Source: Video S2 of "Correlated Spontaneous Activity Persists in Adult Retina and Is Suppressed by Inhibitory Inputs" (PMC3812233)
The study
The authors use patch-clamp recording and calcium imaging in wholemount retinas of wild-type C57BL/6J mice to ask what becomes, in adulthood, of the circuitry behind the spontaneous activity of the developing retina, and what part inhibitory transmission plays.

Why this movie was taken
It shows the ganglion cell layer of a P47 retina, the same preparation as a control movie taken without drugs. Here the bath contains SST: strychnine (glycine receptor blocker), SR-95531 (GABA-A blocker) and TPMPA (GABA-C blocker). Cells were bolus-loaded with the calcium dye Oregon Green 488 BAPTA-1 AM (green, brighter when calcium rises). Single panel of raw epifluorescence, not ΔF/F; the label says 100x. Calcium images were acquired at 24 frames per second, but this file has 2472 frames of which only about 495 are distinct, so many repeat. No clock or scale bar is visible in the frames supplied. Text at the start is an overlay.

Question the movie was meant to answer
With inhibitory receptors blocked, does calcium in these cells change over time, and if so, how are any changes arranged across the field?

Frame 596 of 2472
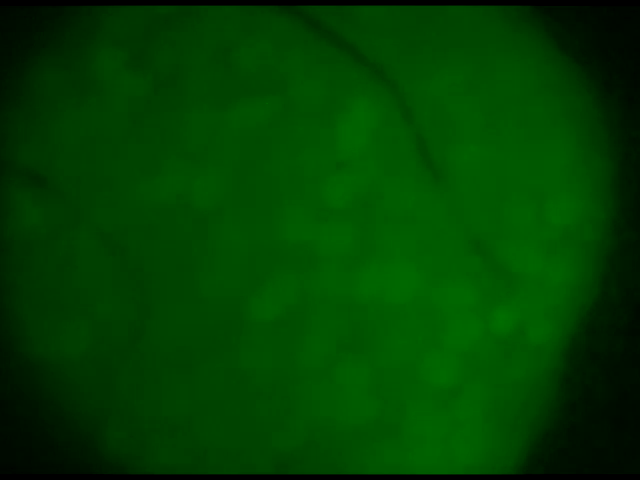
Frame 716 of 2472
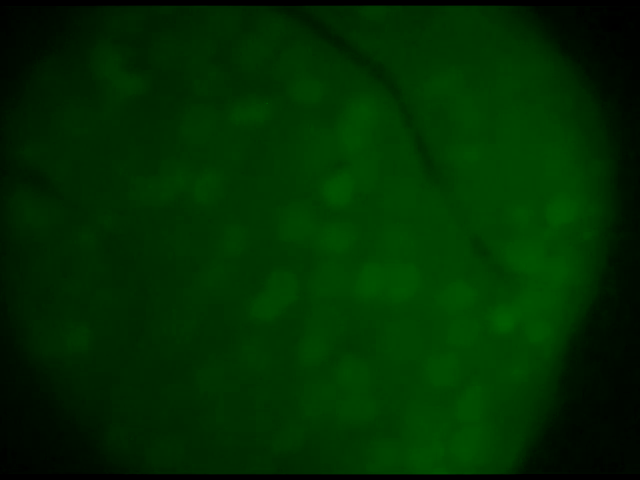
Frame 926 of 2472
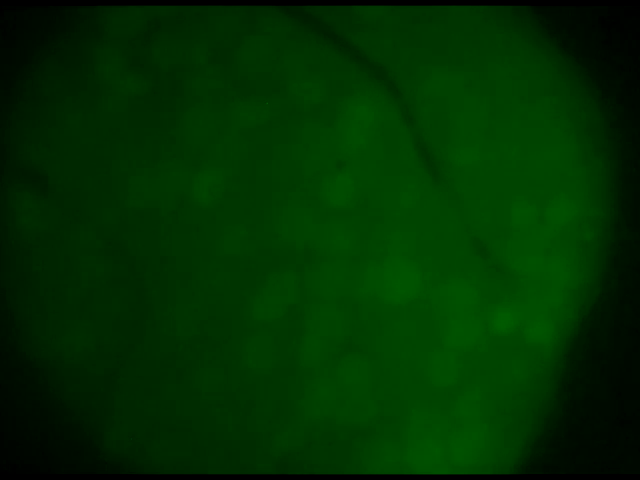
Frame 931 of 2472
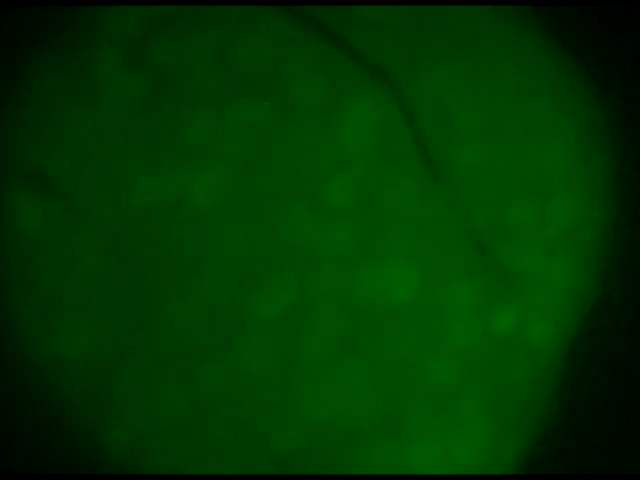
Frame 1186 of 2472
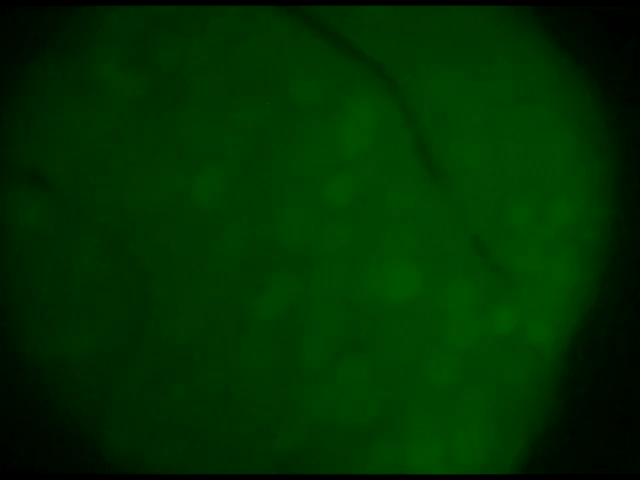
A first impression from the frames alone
A cell beyond the strip appears to join some population events and skip others. Seen by eye in the supplied frames: this soma stands out clearly after the third (636, 706-777), fifth (1276, 1341) and ninth (2188) events. It is weak or indistinct in the samples after the fourth (989), sixth (1553, 1624), eighth (1906) and tenth (2400), although tissue around it brightens in several of these. The notes track unequal clearance but not event-by-event participation by one cell. Inference: a cell near threshold, or one with a long personal refractory period, may fire in only a subset of waves; two inputs with different recruitment are another option. Focus drift and the different sampling time after each onset could produce the same appearance.

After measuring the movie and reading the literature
One retinal cell joins only some waves
In an adult mouse retina with inhibition blocked, one cell near the tissue edge shows a large, slow calcium rise in 4 of 11 fully recorded population events and no clear rise in the other 7, although the tissue around it brightens every time, and it mostly follows how strong the event is nearby.

What cannot be settled comes first. The movie has no spikes, currents or cell identities, so why this cell skips events is untested, and the simplest size-threshold account fails in one event pair.

The observation itself is sound. Blocking inhibition makes the whole layer brighten repeatedly, much of it diffuse light, so I subtracted a local annulus. The chosen soma rises strongly in 4 of 11 fully recorded events (335, 590, 1190, 2140; steps 6.6-9.0 grey levels) and then decays slowly. In the other 7 its step is -2.7 to +0.8, against -2.1 to +0.2 in quiet windows. Event 1718 may hold a small response, and two skips fall on an earlier decay. The first reader missed the join at 335. Difference images show a bright soma in the joined events and none in five skipped ones.

Focus is unlikely: drift is slow and one-directional, brightness-corrected vessel sharpness is no higher in joined events, and a neighbour 58 pixels away responds in three events this soma skips. In the drug-free movie a soma at about the same place is flat, although the match of cells is probable rather than certain.

The cell is unusual here. Of 21 responsive somata it joins the fewest of nine larger events, 4 of 9, and it alone combines skipping with no intermediate responses; 19 others are graded.

In all 21 cells, response size goes with the size of the event nearby (median rank correlation 0.83). For this cell, 27 of 28 joined/skipped pairs are in the expected order. A cell that needs strong local drive, then responds steeply, is therefore my preferred account, at about 50%. The exception matters: event 95 was at least as large nearby as 335, yet only 335 recruited the cell. My first report claimed complete separation by integrated signal; its windows overlapped later events and I withdraw that. A different wave path, input pathway or slow excitability change remains possible. A fixed refractory period does not fit, since the cell fired twice 255 frames apart but stayed silent 655 frames after a discharge.

The source paper does not analyse which cells join which waves; Fig 3 shows one recorded cell and a region average. Partial participation is known in developing retina, about half of the cells, and a paper I could not open has participation in its title. What remains is one adult, single-cell case of a known behaviour. Cell-attached recording with fast local wave mapping would separate threshold from pathway.

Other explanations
1. Different wave path or input pathway (for example ON vs OFF), about 28%. For: the 95/335 pair; the front reaches X's area late in joined events (lags 0.9, 1.0, 1.4, 3.2 file frames) and not in 95 (0.0) or 930 (-1.1). Against: skipped 1538 (0.8), 1845 (0.6) and 2365 (0.6) are within the 5-frame sampling of the joined ones. Pathway cannot be tested here.
2. Slow change in X's excitability, about 14%. For: could explain 95 vs 335. Against: joins and skips are interleaved.
3. Fixed personal refractory period, about 3%. Against: joins at 335 and 590 are 255 frames apart; skips at 1538 and 1845 come 348 and 655 frames after the last discharge.
4. Focus, drift, sampling time or compression, about 5%. Against: onset-aligned traces, brightness-corrected sharpness, a responding neighbour. A purely local focus change at the tissue edge is not fully excluded.

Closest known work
PMC7177749 (opened at the relevant passages), nearest paper opened: in developing retina, on average about 53% of cells participate in waves. Same: cells join only some waves. Differs: second postnatal week, inhibition intact, averages over cells. What is left as new: one adult cell, under full inhibitory block, followed through 11 events with a bimodal response.
Firl et al. 2013, PMC3628007 (could not be opened; title seen in the review's references): inhibition and extrasynaptic glutamate modulate ganglion cell participation. Conceptually closest; it may already cover this.
PMC4861735 (opened, passages): ON before OFF recruitment; rod bipolar cells not reliably recruited. Developmental.
PMC3812233 (opened): adult waves, no participation analysis.

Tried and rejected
Strict local-size threshold: fails in 1 of 28 event pairs, in all 12 ring/window versions. My earlier complete separation by area is withdrawn: its windows included following events, which also caused the false peak of 18.0 and lag near -90 at 1440.
General all-or-none behaviour: rejected; 19 of 21 cells have intermediate responses.
Different ensembles per wave: weakened. Between 95 and 335, differences above 1.5 levels were larger in 335 for 1 cell (X) and larger in 95 for 6; for most cells this follows the larger local event.
Focus, drift and refractory period: see rivals. Arrival direction: suggestive, unresolved.
Failed runs: automatic null gave no windows; one script stopped after printing X's steps. Cells under the overlay were excluded.

